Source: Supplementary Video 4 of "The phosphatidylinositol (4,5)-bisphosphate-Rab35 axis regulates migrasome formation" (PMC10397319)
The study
The authors use cultured NRK (rat kidney) cells to ask whether phosphoinositide lipid signalling has a part in the making of migrasomes, vesicular organelles that form on retraction fibers, the thin strands at the trailing edge of migrating cells. PIP5K1A is a lipid kinase that converts PI4P into PI(4,5)P2.

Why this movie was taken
It shows NRK cells in which the PIP5K1A gene has been knocked out; a separate movie shows wild-type cells as the comparison. The cells stably express TSPAN4-mCherry (red), a tetraspanin used in the study as a migrasome marker; it is the only channel shown. Single panel with many cells in the field, labelled PIP5K1A-KO. Live confocal imaging, 1 frame every 6 min, 71 frames; the printed clock runs from 00:00 to 07:00, which at this interval is hours:minutes, so 7 h. Scale bar 20 µm.

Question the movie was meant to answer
How do cells lacking PIP5K1A move over several hours, and what, if anything, do they leave behind them?

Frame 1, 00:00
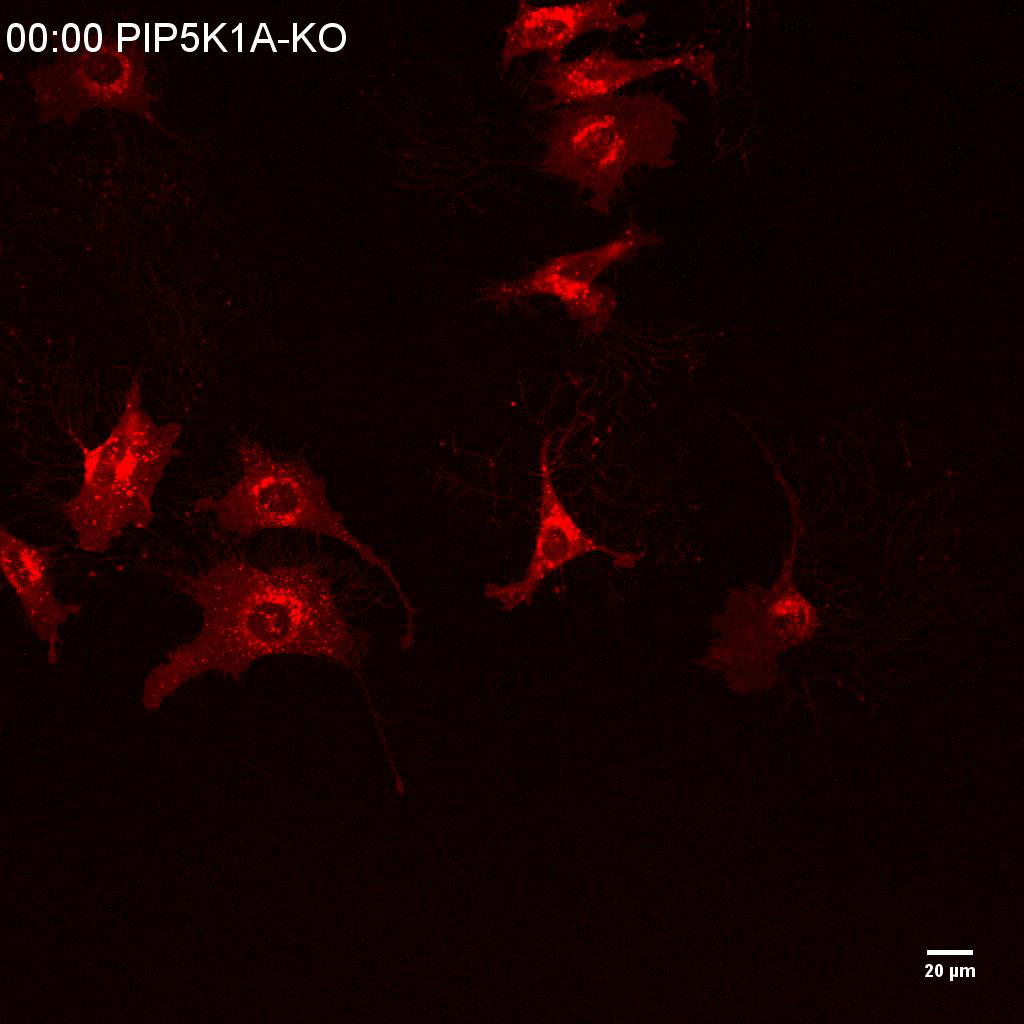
These NRK cells crawl on a flat substrate by pushing out a broad lamella at the front and pulling the rear free of its adhesions. Where the rear stays anchored, the membrane is drawn into thin retraction fibers. In normal NRK cells, migrasomes swell on these fibers as vesicles up to a few micrometres wide, at sites where tetraspanins such as TSPAN4 gather into stiff membrane domains. PIP5K1A makes PI(4,5)P2, which could help mark or build those sites, so its knockout asks whether cells can still move and lay fibers, and whether the fibers still carry migrasomes.

The knockout cells are already spread, and several are polarised. TSPAN4-mCherry lines the plasma membrane and fills puncta crowded around the dark nuclei, probably endosomes, lysosomes and secretory compartments. Retraction fibers clearly form without the kinase: branched arrays fan out from the triangular cell in mid-field and lie beside the rounded cell to its right, recording movement before filming began. Most fibers look thin and smooth, with only scattered bright dots, the clearest near the triangular cell. Those dots could be small migrasomes or fiber fragments. Whether they are fewer than normal needs the wild-type movie, and one frame cannot show whether they grow.

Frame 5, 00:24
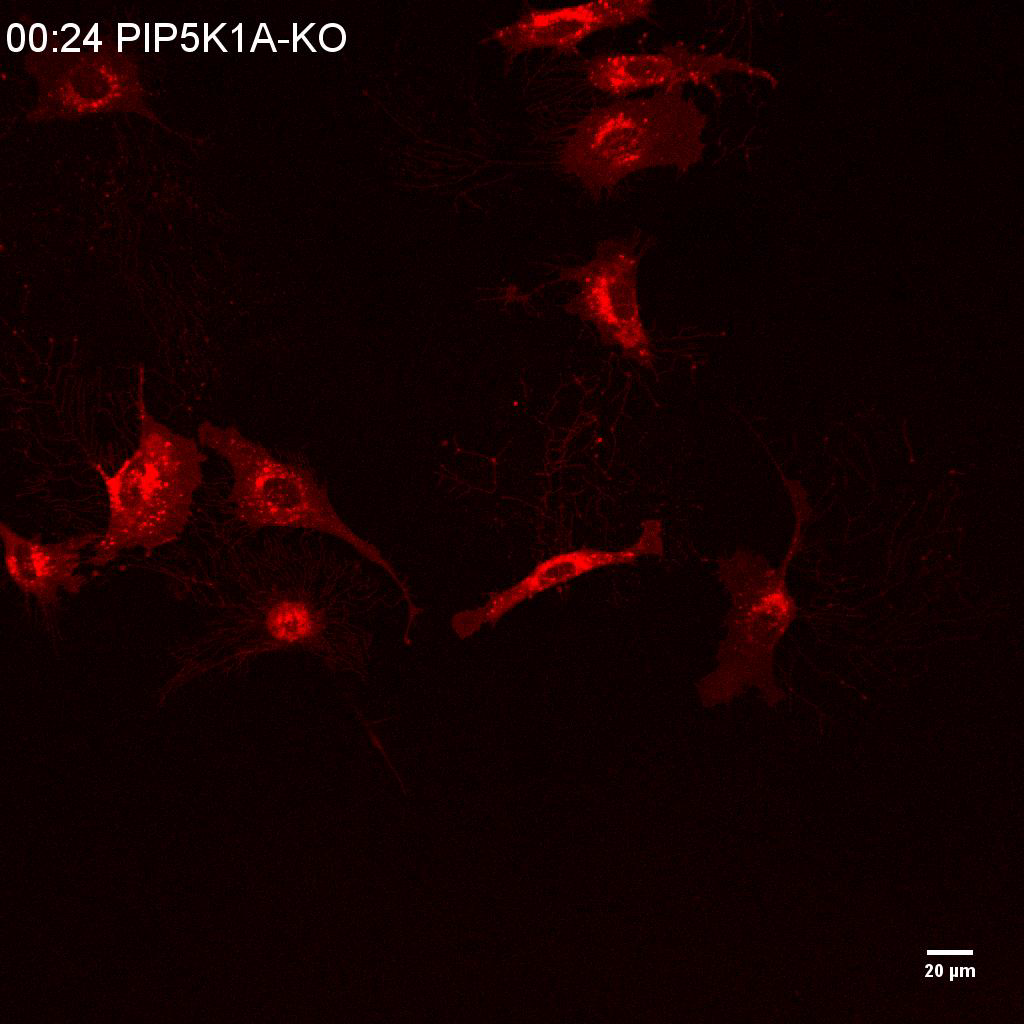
The large spread cell lowest in the left-hand group rounds up: it is still flat at 00:06, contracted by 00:12 and a compact ball by 00:18. This is probably mitotic entry, when cells disassemble most adhesions and raise cortical tension. The loss of its clear nuclear outline and the absence of obvious blebbing fit that better than apoptosis, but only division would settle it. Its membrane stays pinned all round, drawing out a halo of fibers that traces the old footprint. These fibers come from rounding rather than crawling, and so far look largely smooth.

The triangular cell makes fibers by migration. It pulls in its thick tail, which is gone by 00:24, leaves thin strands in its place, and becomes a spindle with a lamella at each end. So adhesion release and fiber formation work without PIP5K1A. The bright dots on its older fibers keep their positions without clear growth, suggesting stable, anchored structures; 24 minutes is too short to exclude slow swelling.

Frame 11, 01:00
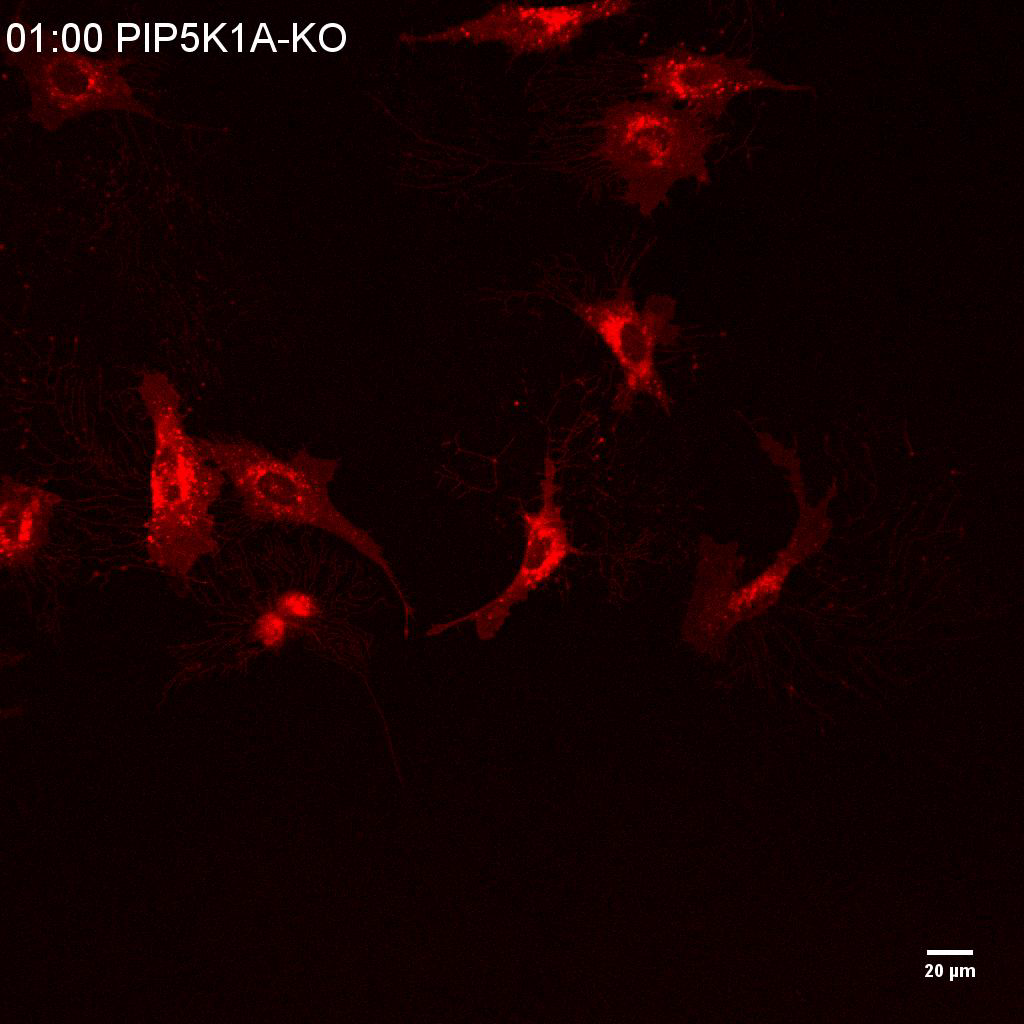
The rounded cell divides, confirming mitotic entry: it stays a compact ball through 00:54, and by 01:00 a furrow has split it into two bright lobes, about 40 minutes after rounding. Its fibers stay attached to the old footprint throughout. In other cells such fibers help guide spindle orientation and respreading; here they at least show that losing PIP5K1A blocks neither cytokinesis nor the anchoring of fibers.

The spindle cell repolarises. A side lamella appears at 00:42, and by 01:00 it has become a long process running back into the cell's own older fibers while the former right-hand arm withdraws. Those fibers probably offer adhesive tracks, though chance overlap is possible. The cell at far right drops its lower lobe as a new lamella spreads on its left, exposing fibers on the vacated side.

New and old fibers alike remain mostly thin. The few bright dots near the spindle cell persist without clear growth, so nothing here shows migrasomes swelling.

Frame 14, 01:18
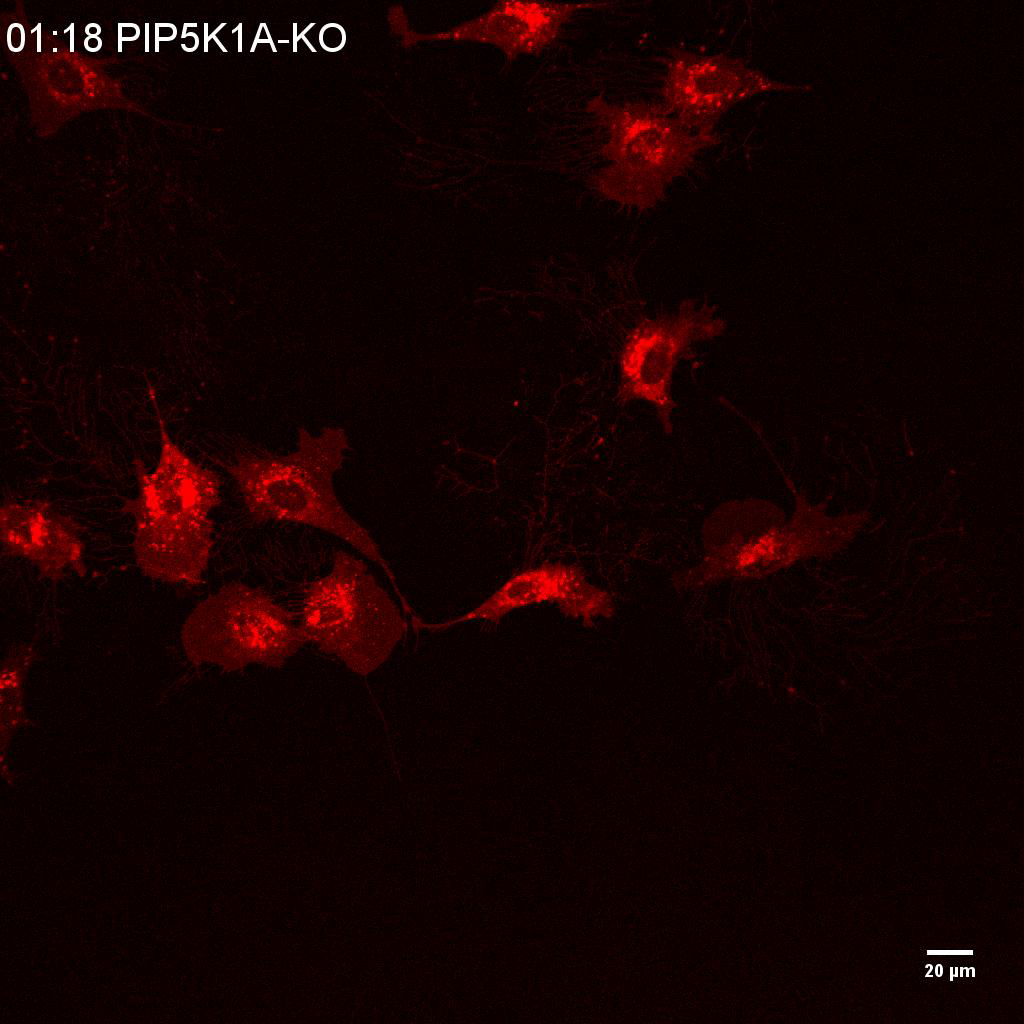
The two daughters respread quickly after cytokinesis. By 01:06 they are flattening, by 01:12 broad lamellae face away from each other, and by 01:18 each has a clear nuclear outline and perinuclear puncta. They separate with a narrow connection and fine strands still between them, and much of their spreading covers the footprint held by the mother's fibers. Those fibers may have supplied ready adhesion sites, but the outward polarity could also simply follow the division axis.

The spindle cell abandons the process it had sent into its old fibers. That process thins by 01:06 and is gone by 01:18, leaving a branched trail, while a new lamella opens on the opposite side of the nucleus from the arm touching its neighbour. This weakens my idea that old fibers guide it. The left-hand elongated cell and the far-right cell likewise draw their upper lobes into thin tails.

The new trails carry only tiny dots, and the older bright dots have not visibly enlarged, though 18 minutes is short for judging migrasome growth.

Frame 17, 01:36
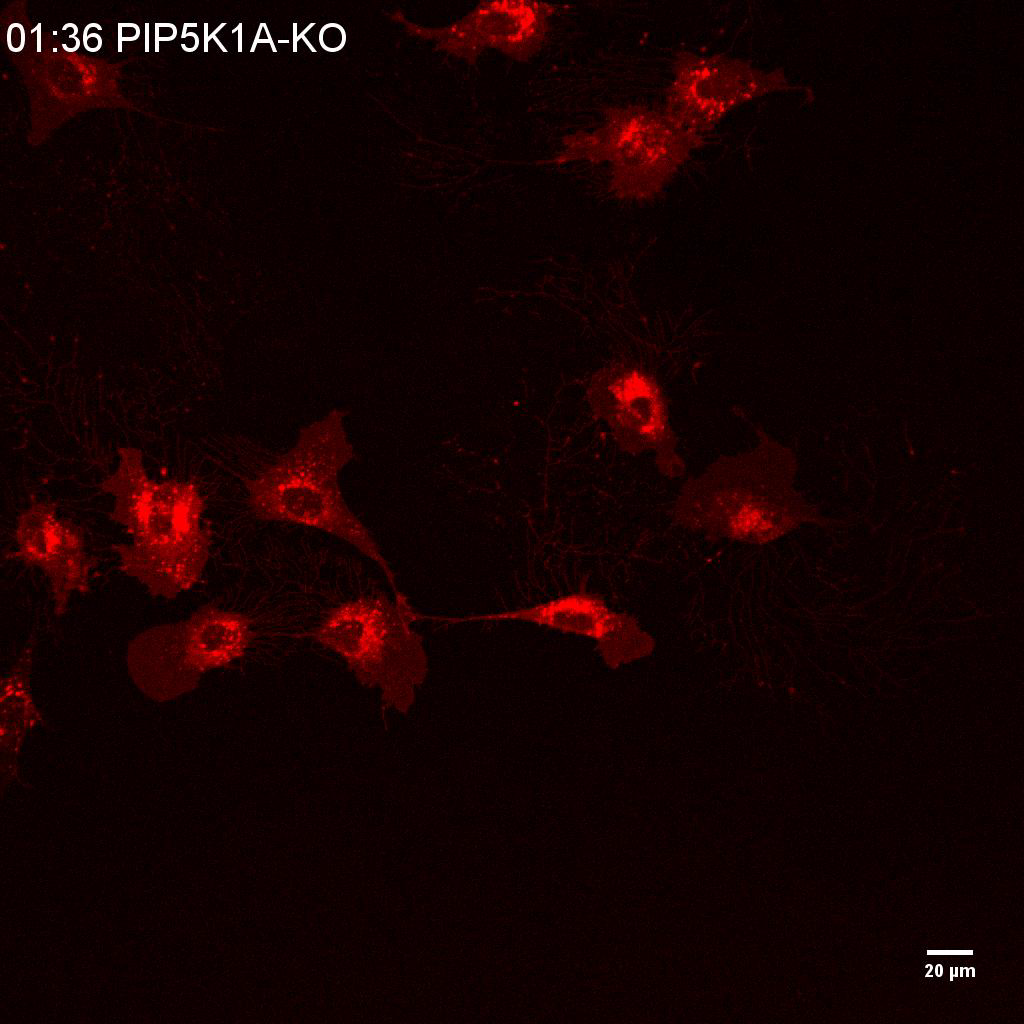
The daughters are now migrating apart, each led by the lamella it opened after division, and the gap between their nuclei grows from roughly 35 to 60 µm. They leave combs of retraction fibers behind them, and a fine thread still runs between them. This could be the intercellular bridge or a shared fiber, so abscission is not settled.

The spindle cell has committed to its new front. Its nucleus advances about 25 µm while the tail, still attached near its neighbour, stretches thin and the vacated flank fills with fibers. The cell above it drops its upper lamella, leaving a fan of fibers, and pushes out a lower lobe. The far-right cell withdraws its right arm and spreads upward.

Motility, repolarisation and rear release therefore all persist without PIP5K1A. These fresh fibers look smooth, and the isolated bright dot near the spindle cell's older trail holds its position and size, so TSPAN4 still shows no clear migrasome growth here.

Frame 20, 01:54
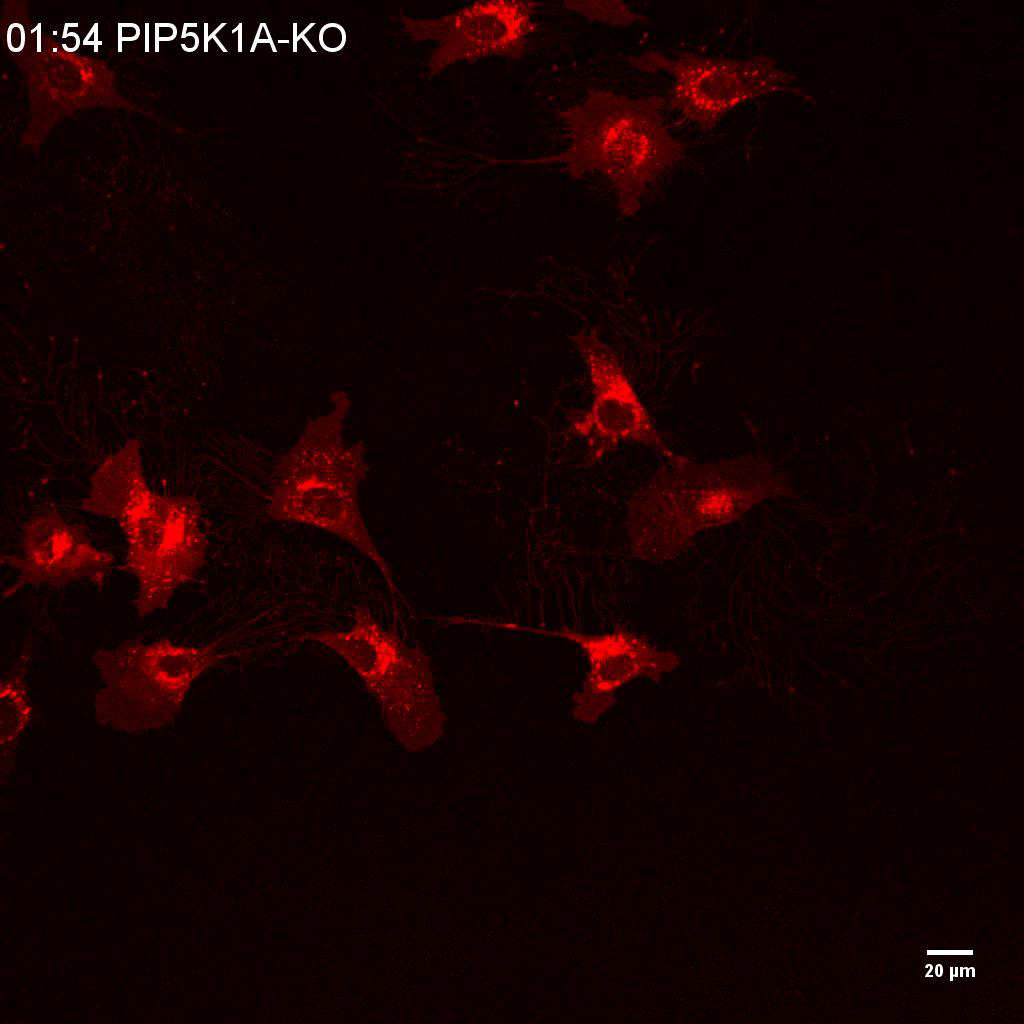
The daughters keep moving apart, their nuclei now about 85 µm apart. Each narrows at the rear behind a broad lamella facing open substrate, and fine arched strands still span the gap, so abscission remains unresolved.

The spindle cell's single front splits into two lobes by 01:42, and these diverge by 01:54. Its nucleus still advances about 25 µm, so competing protrusions, probably separate zones of Rac-driven actin assembly, do not halt it. The pinned tail thins at its far end and carries a bright bulge, more likely membrane or organelles caught in the tail than a migrasome.

The cell above touches the far-right cell's lamella at 01:42, then that lobe thins to a tail while the opposite end extends over older fibers. This resembles contact inhibition of locomotion, but the new extension is already present at first contact, and the far-right cell keeps advancing.

The exposed fibers stay thin, and the isolated bright dot is unchanged: movement continues without clear migrasome growth.

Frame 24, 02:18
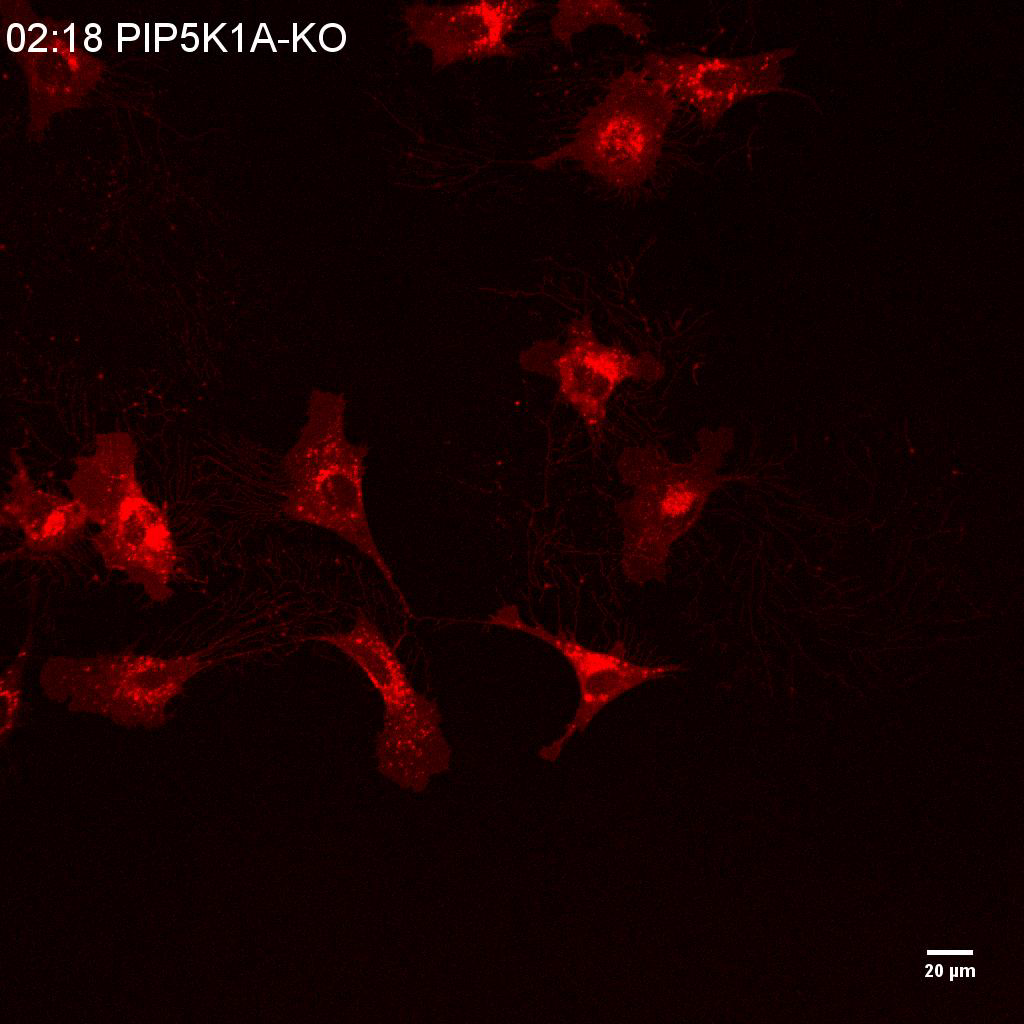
The spindle cell stalls and loses its clear front. Both of its leading lobes narrow into thin arms, while the tail thickens from the cell body outward and opens a small lamella by 02:18. Tension shared among three anchored arms probably balances the pull on the nucleus, which barely advances, so my earlier view that the split front would not halt it held only briefly. The bright bulge merges into the thickening tail, supporting trapped cytoplasm or membrane rather than a migrasome.

The cell above releases its tail from the far-right cell by 02:06. Its nucleus moves about 20 µm away, then lamellae open on both sides over old fibers. That strengthens the case for contact inhibition, although the far-right cell still moves toward the vacated space as its front divides into lobes.

The daughters' nuclei are now roughly 100 µm apart, with strands still between them. Most trails stay thin, but two TSPAN4 dots appear by 02:06 on the spindle cell's comb, which was plain at 01:54, and one reaches about four-fifths of the isolated dot's signal by 02:18. They could be young migrasomes or membrane gathering at fiber junctions. The isolated dot itself does not grow.

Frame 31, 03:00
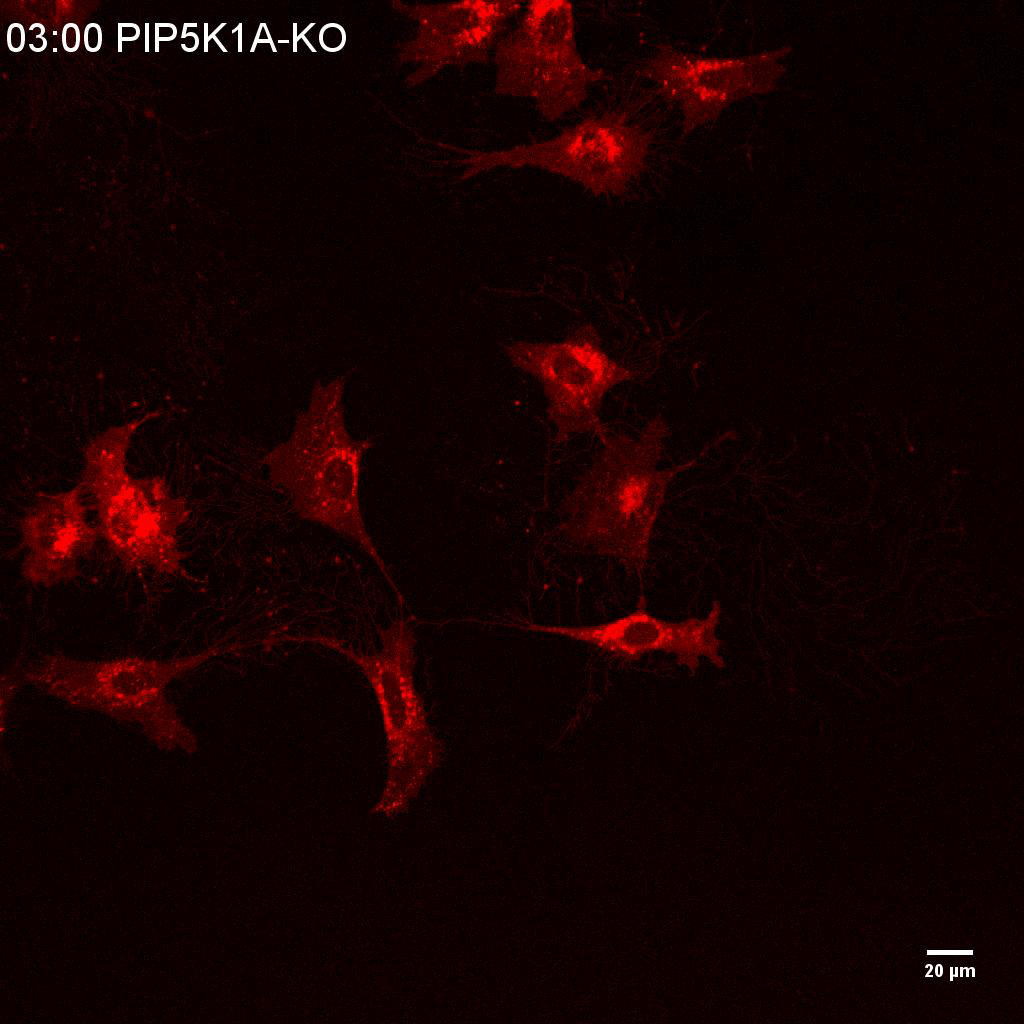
The spindle cell resolves its three-way stall by giving up its lower arm. A new lobe opens near its right arm by 02:24 and broadens by 02:36, while the lower arm thins and is gone by 02:54, leaving a faint, slightly beaded trail. Its nucleus shifts about 25 µm as the body straightens between the old tail and the new front. Adhesion loss in one arm, with contractile tension redirected along the other two, would explain this.

The far-right cell meets the process of the cell above at about 02:36 and the spindle cell's new lobe at about 02:48. Its lower lobe then shrinks to a thin strand and it spreads leftward, while the upper cell's process thins to a short link. This fits contact inhibition better than the earlier encounter did.

Both daughters now lose polarity: their fronts narrow, and new lobes open on their sibling-facing sides, although the nuclei are still slightly farther apart, about 115 µm.

Some TSPAN4 dots on older fibers grow. One near the far-right cell's lower edge gains about 1.6-fold in signal from 02:18, and one on the first mother's old fibers doubles, while the isolated dot stays constant. Slow TSPAN4 gain at a fixed spot is what a small migrasome would show, so loss of PIP5K1A does not stop it everywhere.

